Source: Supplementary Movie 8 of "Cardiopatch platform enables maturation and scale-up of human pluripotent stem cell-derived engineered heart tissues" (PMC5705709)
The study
The authors grow flat heart-muscle tissues ("cardiopatches") from cardiomyocytes derived from human induced pluripotent stem cells, in a hydrogel held by a nylon frame. They test the patches in culture and after implantation in rodents.

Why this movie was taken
It belongs to the test of how implants fare in a living host. Patches cultured for 3 weeks (7 × 7 mm, 0.5 million cells) were placed in dorsal skinfold window chambers in nude mice, on the muscle of the remaining skin layer under a glass coverslip. This is an intravital view of the implant region 2 weeks after implantation. Mice were anaesthetised with isoflurane for imaging. It is a single greyscale panel, apparently transmitted brightfield without a fluorescent marker; the methods describe brightfield vessel imaging at ×5 and 500–600 nm, where haemoglobin absorbs light and blood looks dark, but do not give settings for this movie. The caption gives a 200 µm scale bar, not visible in the frames supplied. Frame interval and duration are not stated; no clock is visible.

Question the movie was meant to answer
What is the state of the blood vessels in the implant region at this time, and is there any movement within them?

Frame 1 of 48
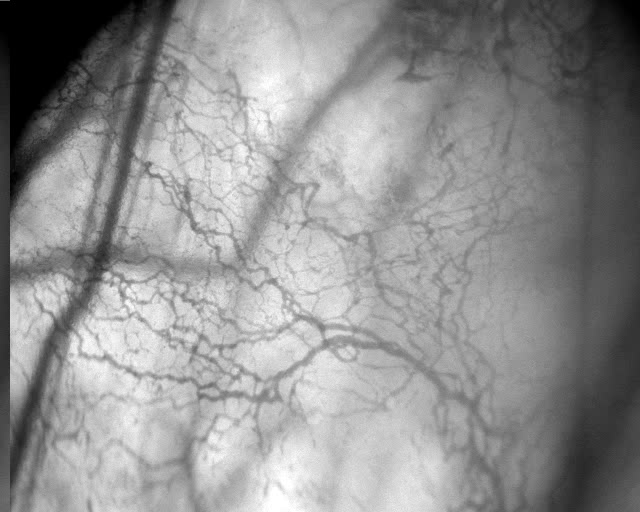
The implant region holds a dense, blood-filled vessel network two weeks after grafting. The patch went in as a sheet of human cardiomyocytes in hydrogel, laid on the mouse's skin muscle, and heart muscle's high oxygen demand means that diffusion alone supports only a thin layer. Survival therefore depends largely on endothelial sprouts from the host joining into loops, connecting to arterioles and venules, and being remodelled by flow. Haemoglobin in red cells probably provides the contrast, so the dark lines report blood-filled lumens rather than vessel walls; empty sprouts and the unlabelled cardiomyocytes would be largely invisible. The blood must be the mouse's, and the endothelium probably is too, although no marker shows it.

Fine, winding vessels here interconnect into irregular polygonal meshes and converge on thicker branches that join a curved trunk, probably a collecting venule, although a still image cannot give flow direction. Their tortuosity and uneven calibre resemble young, still-remodelling vessels in other healing tissues, whereas resting skeletal muscle usually has straighter capillaries running along its fibres. The broad, blurred straight bands lie out of focus and could be larger host vessels or nylon-frame fibres. Blood filling suggests connection to the circulation but does not prove perfusion, since stagnant blood would look similar. The coming frames test whether blood moves, and whether any tissue movement reflects breathing, pulse or graft contraction.

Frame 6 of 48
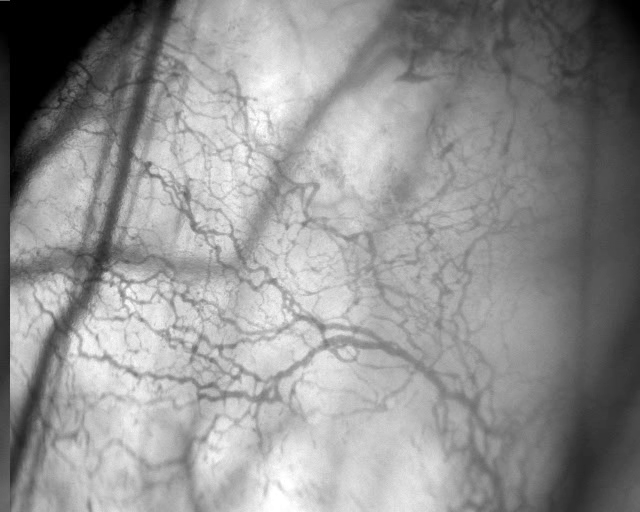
Blood is moving through the fine network. Brightness fluctuates more inside the narrow lumens than in the tissue islands, and in the small arcades of the mesh the paler and darker stretches shift steadily along the vessel from frame to frame. These are probably plasma-rich gaps and denser groups of red cells carried by flow, because they keep one direction in each vessel while the walls stay put. In the clearest arcades they advance roughly half a vessel width per frame. In the thin branches leading toward the curved trunk, the blood already runs trunkward.

The vessels themselves hold their layout and calibre. That fits a short stretch of time, since sprouting and pruning take hours to days, and it gives no sign of arteriolar vasomotion here.

The meshes also keep their spacing, so neither breathing nor graft beating visibly deforms the tissue at these sampled moments. That does not show the cardiomyocytes are quiescent: their contractions could be small, out of this focal plane or missed between frames.

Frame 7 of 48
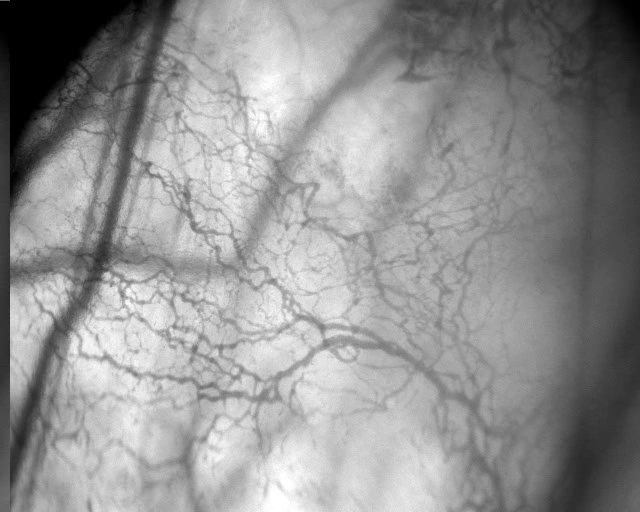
Blood shifts forward along the fine vessels even over this single step. Taken across the network, the intravascular pattern moves along the lumens in the same direction as before, clearest in a thin vessel that skirts the rounded tissue island beside the trunk, while layout and calibre do not change.

The displacement is small, a fraction of a vessel width to about one width, so the frames follow the blood instead of letting one dense column replace another unseen. In window chambers over mouse skin muscle, mean centreline velocity was about 0.12 mm/s at two weeks (PMC5553939). Without a clock or scale I cannot say whether these vessels reach that speed. Single red cells are barely resolved, so what moves is probably clusters of cells and the plasma between them.

Two vessels run side by side into the curved trunk. They could be two merging tributaries, as my venule reading implies, or an arteriole paired with a venule; only flow direction would separate these.

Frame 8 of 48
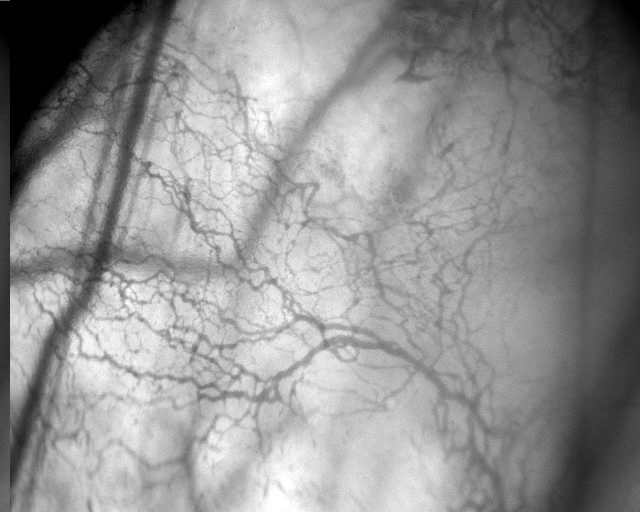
Blood keeps advancing through the fine mesh over this step. The arcade among the ladders and the thin vessel beside the rounded island both carry their paler and darker stretches onward in the same direction as before, so at least these loops are perfused and not merely filled. The meshes do not shift or stretch, so neither breathing nor graft beating is visible between these two frames.

The stable architecture shows how redundant this bed is. Several branches split into closely parallel channels joined by short cross-links, leaving small islands of tissue between them. Such ladders could form when neighbouring sprouts fuse, or when tissue pillars split one vessel in two (intussusception); a static pattern cannot tell which. In other young networks, shear stress later selects among such channels, with well-perfused ones enlarging and slow ones regressing. Some of these links may thus carry little flow, although I cannot rank each one here.

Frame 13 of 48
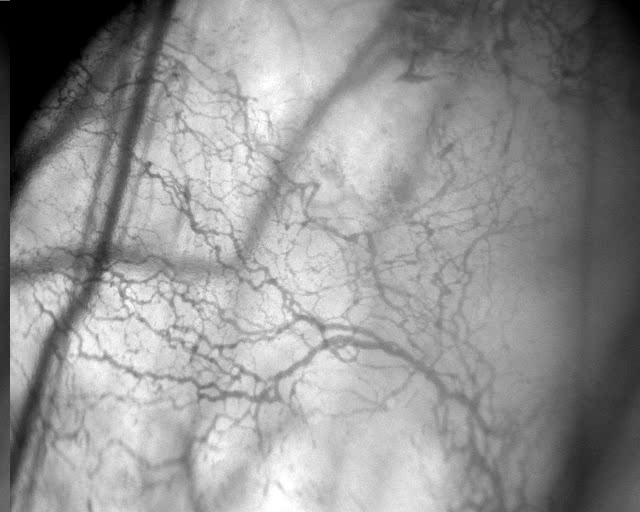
The network is draining toward the curved trunk. Up to this frame, the blood pattern in the long branch and lower tributary on one side, and in the upper tributary on the other, moves toward the trunk, and a small side branch also empties into it. Converging flow is what a collecting venule receives, so this supports the venule reading and makes merging tributaries likelier than an arteriole beside a venule. Within the trunk's two wide side-by-side channels, the dense blood column mostly hides motion.

The loops and ladders keep their calibre. The finest vessels look crisper, but the avascular tissue does too, and a compression refresh of the recording explains that better than capillary recruitment.

The broad, blurred bands now look to me more like deeper host vessels than frame fibres, because one bends where another meets it and two others converge, as branching vessels do. That remains a guess, since overlapping fibres could look similar.

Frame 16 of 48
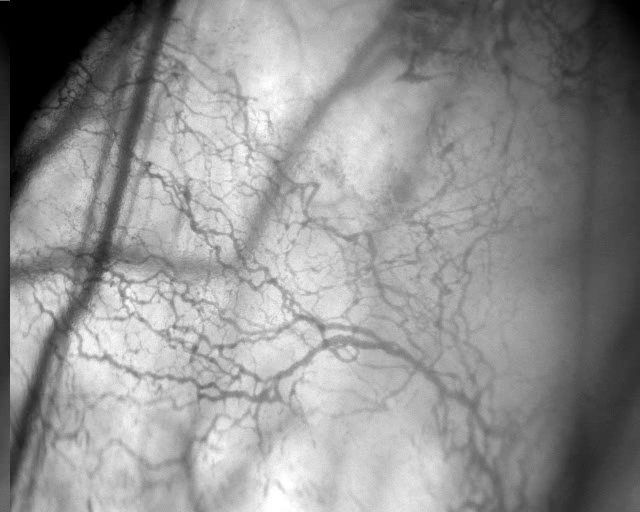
A small ring beside the curved trunk is perfused. A pale, plasma-rich stretch followed by a darker, red-cell-rich one creeps around its curve, leaving the confluence end and heading the way the trunk drains. It covers only about a fifth of the ring's width per frame, much less than the arcades of the mesh. The ring is therefore a slow side loop and not a stalled knot, the kind of redundant path that remodelling often removes in other young beds. Blood in the upper tributary and the arcades also keeps moving trunkward, and the tissue shows no breathing or beating strain.

Diffuse, speckled dark patches between vessels stay in place, in contrast to the streaming blood. They might be red cells leaked from immature, poorly pericyte-covered vessels, pigment-laden macrophages, or out-of-focus capillaries; brightfield absorption alone cannot separate these.

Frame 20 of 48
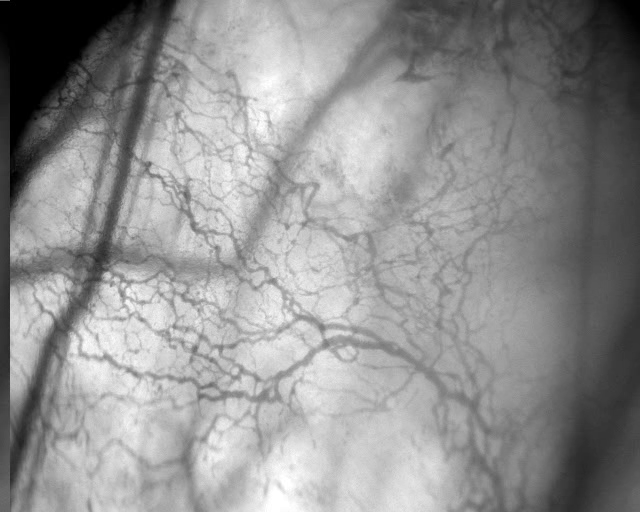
Blood continues to run through the mesh and out of the twisted branch. Where that branch divides below, its outlets carry their blood pattern away from it and toward the trunk's side of the network, while the long branch keeps feeding the lower tributary. Layout and calibre do not change.

The twisted branch keeps a small, dark swelling in place. Since blood moves in the outlets beyond it, a plug that blocks the whole branch is unlikely; a junction, a tight coil seen end-on, or a local dilation of an immature wall fits better. Parallel channels could still carry flow around one stalled segment.

A faint, blurred track near the lower end of this branch is beginning to darken. Its cause is not yet clear, but red cells slowly entering a deeper vessel would do this.

Fine winding vessels stay sharp where they cross the broad blurred bands, which places mesh and bands at different depths.

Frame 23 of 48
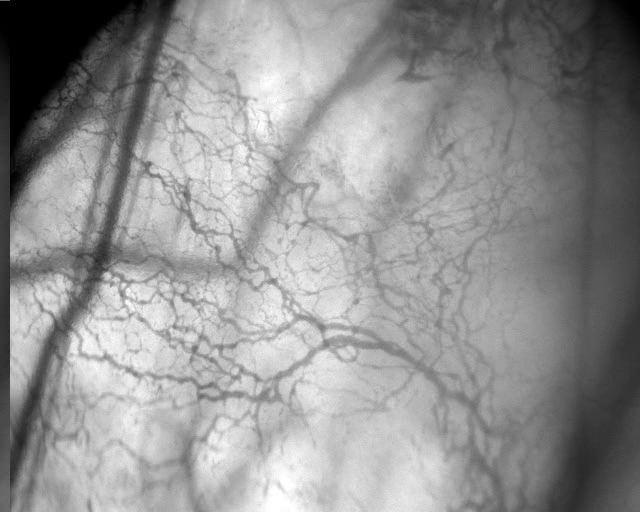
Blood keeps streaming in the fine vessels: the arcades and the long branch carry it toward the trunk, and one of the branches joining the trunk from the mesh now shows its trunkward shift clearly. In a tapering side vessel below the trunk, the tip of the dark blood column has also crept outward, by about one vessel width over the preceding frames. Red cells pushing into a narrow, poorly drained segment would look like this; a growing sprout is less likely, since endothelial tips take hours to extend.

The broad bands show grain that changes without any movement along the band, so they give no readable flow. Their width and depth would blur red-cell patterns even if blood were moving fast.

The thick bent band also runs alongside thinner parallel bands. Arterioles and venules often travel as such pairs in skin and muscle, which modestly favours host vessels over frame fibres, though bundled fibres could look alike.

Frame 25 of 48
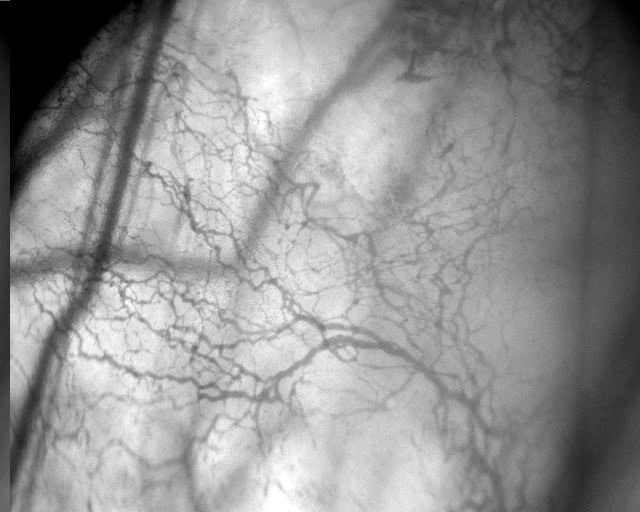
Blood flow is now traceable in a hair-thin vessel that runs up to the lower limb of the thick band. A dark, red-cell-rich stretch has entered it behind a pale plasma gap, and both advance toward the band. The same orderly advance continues in a vertical branch of the mesh on the other side. Fine vessels look crisper at this frame, but so does the tissue between them, so this does not mean newly opened capillaries.

Filled vessels are unevenly distributed. They form a tight mesh on one side of the broad cross-band, while the tissue just opposite holds only a few hair-thin ones. In other grafts, oxygen-starved cells release VEGF and draw sprouts toward themselves, so this contrast could mark local differences in graft demand or the graft's edge. Vessels in another plane or without red cells could also make the sparse area look empty, so I cannot call it poorly vascularised.

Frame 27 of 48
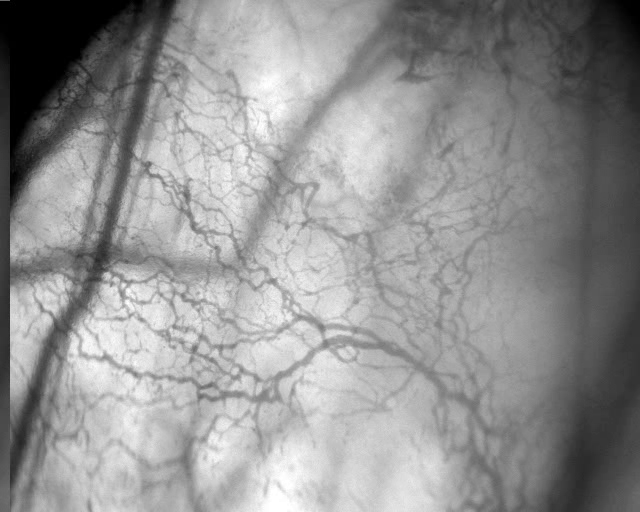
Red cells advance as a distinct clump in the hair-thin vessel that meets the lower limb of the thick band. The dark stretch follows the pale gap ahead of it, each moving about one to two fine-vessel widths over these two steps. Gaps and clumps form in other capillaries because red cells divide unevenly at branch points, so such a vessel receives them in bursts. The vertical branch of the mesh carries a similar train. Wider vessels, filled evenly, show the same motion less clearly.

The cross-band's grain changes but does not travel along the band, so I read no flow from it.

Within the mesh, a few short twigs appear to end blindly in the tissue between loops. They could be blood-filled sprouts that have not yet joined a neighbour, regressing branches, or capillaries that leave the focal plane. None extends or retracts over these two steps, as expected if sprouting takes hours.

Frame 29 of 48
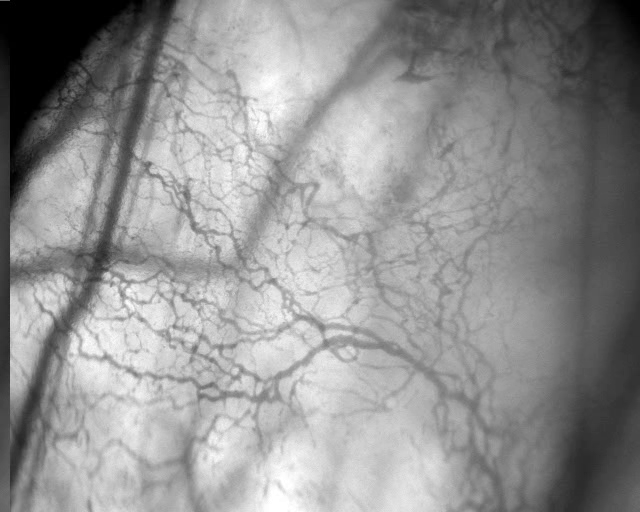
The network is perfused and graded by flow as well as by calibre. Over these two steps the red-cell clump in the hair-thin vessel moves on toward the thick band, the vertical branch carries its train onward, and the long branch continues to deliver blood toward the trunk. Patterns in the long branch move about one vessel width per frame, those in the fine arcades about half a width, and those in the ring beside the trunk only about a fifth.

Hair-thin loops join medium branches, which join the thicker trunk, so the faster flow lies in the collecting branches. In other developing networks, endothelial cells sense shear stress, and channels carrying more blood enlarge while slow ones shrink. The hierarchy here is consistent with that history. The trunk could instead be an older host vessel from which thin branches sprouted; present flow does not separate these.

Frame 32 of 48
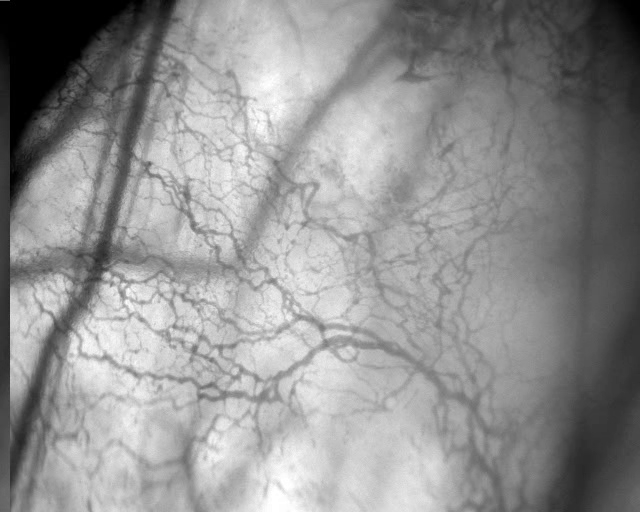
Blood keeps moving through the mesh, and the clump in the hair-thin vessel reaches the edge of the thick band. Near the lower end of the twisted branch, the blurred track has darkened further into two arms of a Y, most strongly in one arm and the stem. A deeper vessel slowly gaining red cells would explain it, since calibre and position of the sharp vessels in front do not change.

The twisted branch offers a possible link between the fine mesh and the larger vessels. Its bundled channels converge on a small dark knob beside the thick band, and a thin dark line continues from the knob to the band's edge. Blood in the branch runs away from the knob, so if the line joins the band, the connection would bring blood in and not drain it. The line could equally pass over or under the band without joining, and the image does not separate these.

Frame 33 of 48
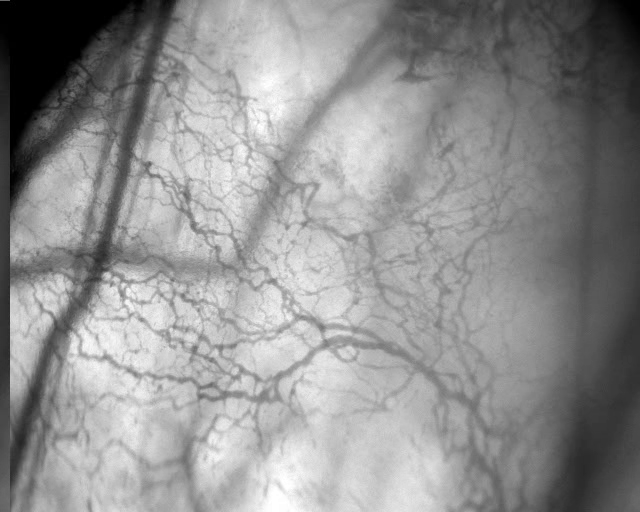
Blood advances again over this single step: across the network the intravascular pattern shifts in the direction already established, clearest in the arcades and in an outlet of the twisted branch. Layout and calibre do not change.

The fine vessels weaken the link I proposed between the twisted branch and the thick band. The thin line leaving the knob meets one edge of the band, and a similar line leaves the opposite edge nearly in register, continuing into hair-thin branches. An arched vessel further along also continues on both sides of the band. Hair-thin vessels on the far side have carried blood toward the band, and vessels on the near side carry it onward with the same heading. The simpler reading is that these vessels cross the band at another depth, joining mesh on its two sides, so the band probably is not this branch's supply. A hidden junction beneath the crossing cannot be excluded.

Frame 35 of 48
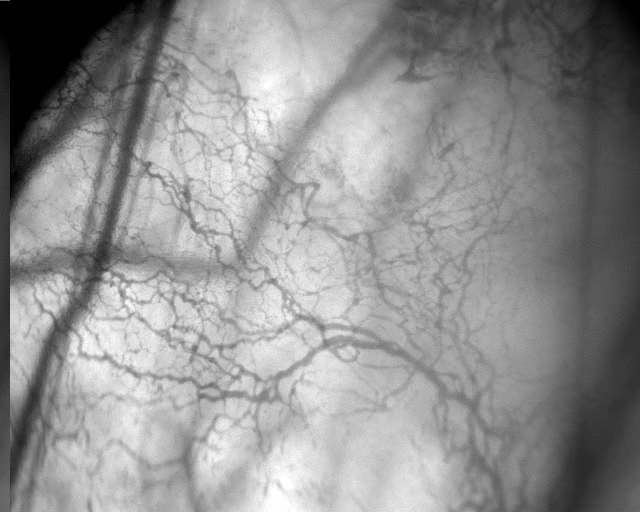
The fine network stays perfused, without visible breathing or beating strain. One hair-thin vessel crossing the cross-band near the lower end of the twisted branch looks beaded, a row of small dark dots instead of a continuous line, and its pale and dark stretches now shift away from the twisted branch. In other capillaries, red cells pass in single file with plasma gaps between them, which would give this look. The dots are too faint to match one by one, so the shift rests on the pattern as a whole.

Beside this thread, the second arm of the blurred Y has now darkened as well, after the first arm and the stem. That order, with arms and stem darkening as one branched track, fits red cells slowly filling a deeper vessel better than a lighting change, which would not follow such a path. The cross-band's grain again shows no movement along the band.

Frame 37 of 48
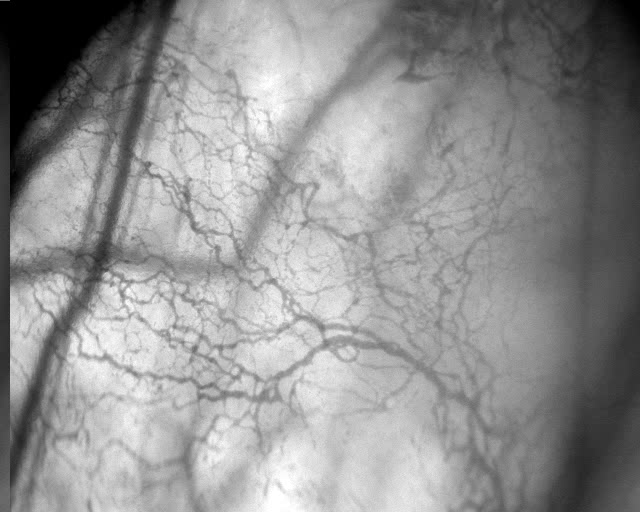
Blood continues to move through the mesh, clearest over these two steps in the vertical branch and in the small side branch that empties into the trunk. The beaded thread is still visible, with only a subtle change. The crisper look of this frame affects the avascular tissue too and does not report new filling.

The tissue islands show how the bed divides up its supply. Just beyond the lower end of the twisted branch, medium vessels arch around a rounded island, and only hair-thin vessels cross its interior. Such nesting would shorten the distance oxygen must diffuse to cells inside each island, which in metabolically active tissues is usually kept to about 100–200 µm or less. Without a visible scale I cannot say whether these gaps meet that limit. Moving blood makes oxygen delivery plausible, but whether the islands contain surviving cardiomyocytes, host stroma or residual hydrogel is unknown.

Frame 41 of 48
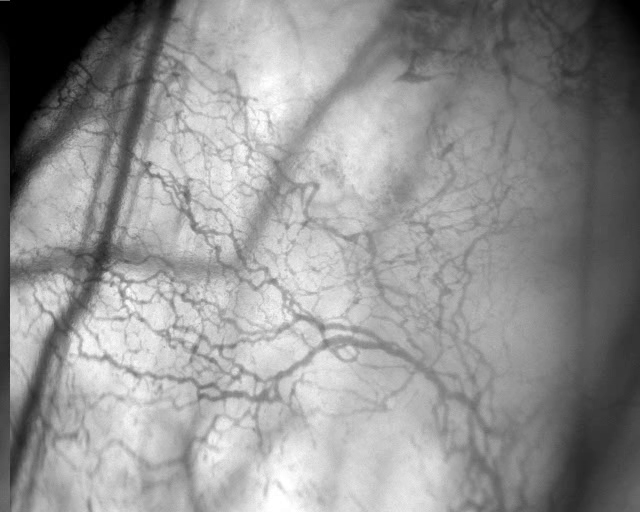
Flow goes on through the ladders: over these four steps the arcade's pale and dark stretches run along it steadily, and the upper tributary carries its pattern into the trunk. The blurred Y beside the beaded thread darkens again, now also where its stem continues past the cross-band, as if its filling had moved onward.

The ladder region bears on how its channels arose. At several junctions, vessels close tightly around small, rounded islands of tissue, which keep their size and place. In other growing beds, intussusception leaves such holes when a pillar forms across a lumen and splits one vessel into two. The opposite is also known: in the chick membrane, perfused capillary meshes around tissue islands merge into larger channels as the islands are lost (PMC8669669). Fused sprouts or coiled vessels seen in projection could look the same. No pillar forms, grows or disappears in this interval, so the pattern does not choose between them.

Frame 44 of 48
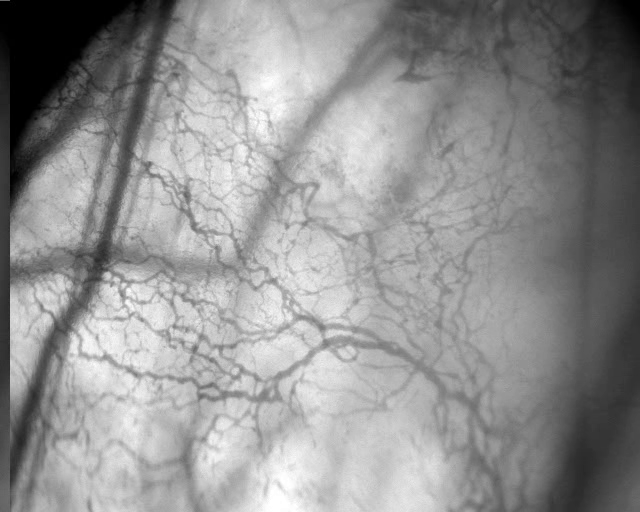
Blood still drains toward the trunk through the upper tributary, the long branch and the arcades, while layout and calibre hold. The cross-band and thick band again show no movement along their length.

The constant calibre says little about how mature the vessel walls are. In arterioles wrapped by smooth muscle, rhythmic vasomotion typically takes several seconds or longer per cycle, so a short recording could miss it, and isoflurane commonly dilates arterioles and can dampen this rhythm. Neither the paired channels of the curved trunk nor the trunk itself narrows or widens. That is compatible with venules, with relaxed arterioles, or with new vessels that have not yet gained contractile smooth muscle. Calibre alone therefore does not settle what the pair is. The flow toward it from both sides is the stronger evidence for merging venous tributaries, although movement in one of the two wide channels stays unresolved.

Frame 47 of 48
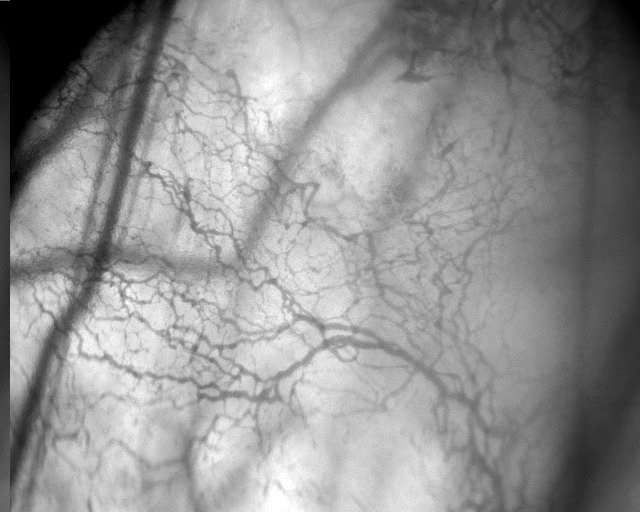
The network ends this stretch still perfused and with the same architecture. Blood moves along the arcades and the long branch toward the trunk, and in the hair-thin vessels at the thick band. The one lasting change in filling is local: the blurred Y near the lower end of the twisted branch is now clearly darker than in the opening frames, probably because a deeper vessel has gained red cells. Capillaries in other tissues also fill and empty over seconds as red cells are redistributed at branch points.

The broad bands give no usable evidence of moving blood. Their grain changes only slightly more than in avascular tissue of similar brightness beside the mesh, and nothing travels along them. The far edge of the tissue is smoother because it is dim and featureless, so it is a poor comparison. If the bands are host vessels, their depth and width could hide the flow.

Flow through the fine mesh is shown; delivery of oxygen to surviving cardiomyocytes remains an inference.

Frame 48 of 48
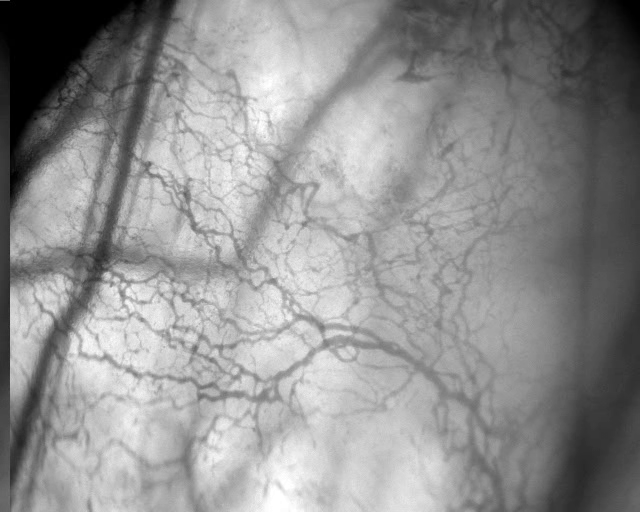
The blood pattern shifts forward once more over this last step, though faintly and only when the fine vessels are taken together. The loops, ladders and curved trunk keep their calibre, and the meshes show no breathing or beating strain.

The network is therefore a working circulation: mouse blood passes through small loops and arcades and collects in the trunk. No marker separates mouse from human endothelium. Host origin is still likely, since the patch was made from cardiomyocytes and the blood must come from the mouse. The winding, looped mesh probably grew or remodelled after grafting, but a single time point cannot exclude older skin-muscle vessels, nor show whether these vessels enter the patch or only lie against it.

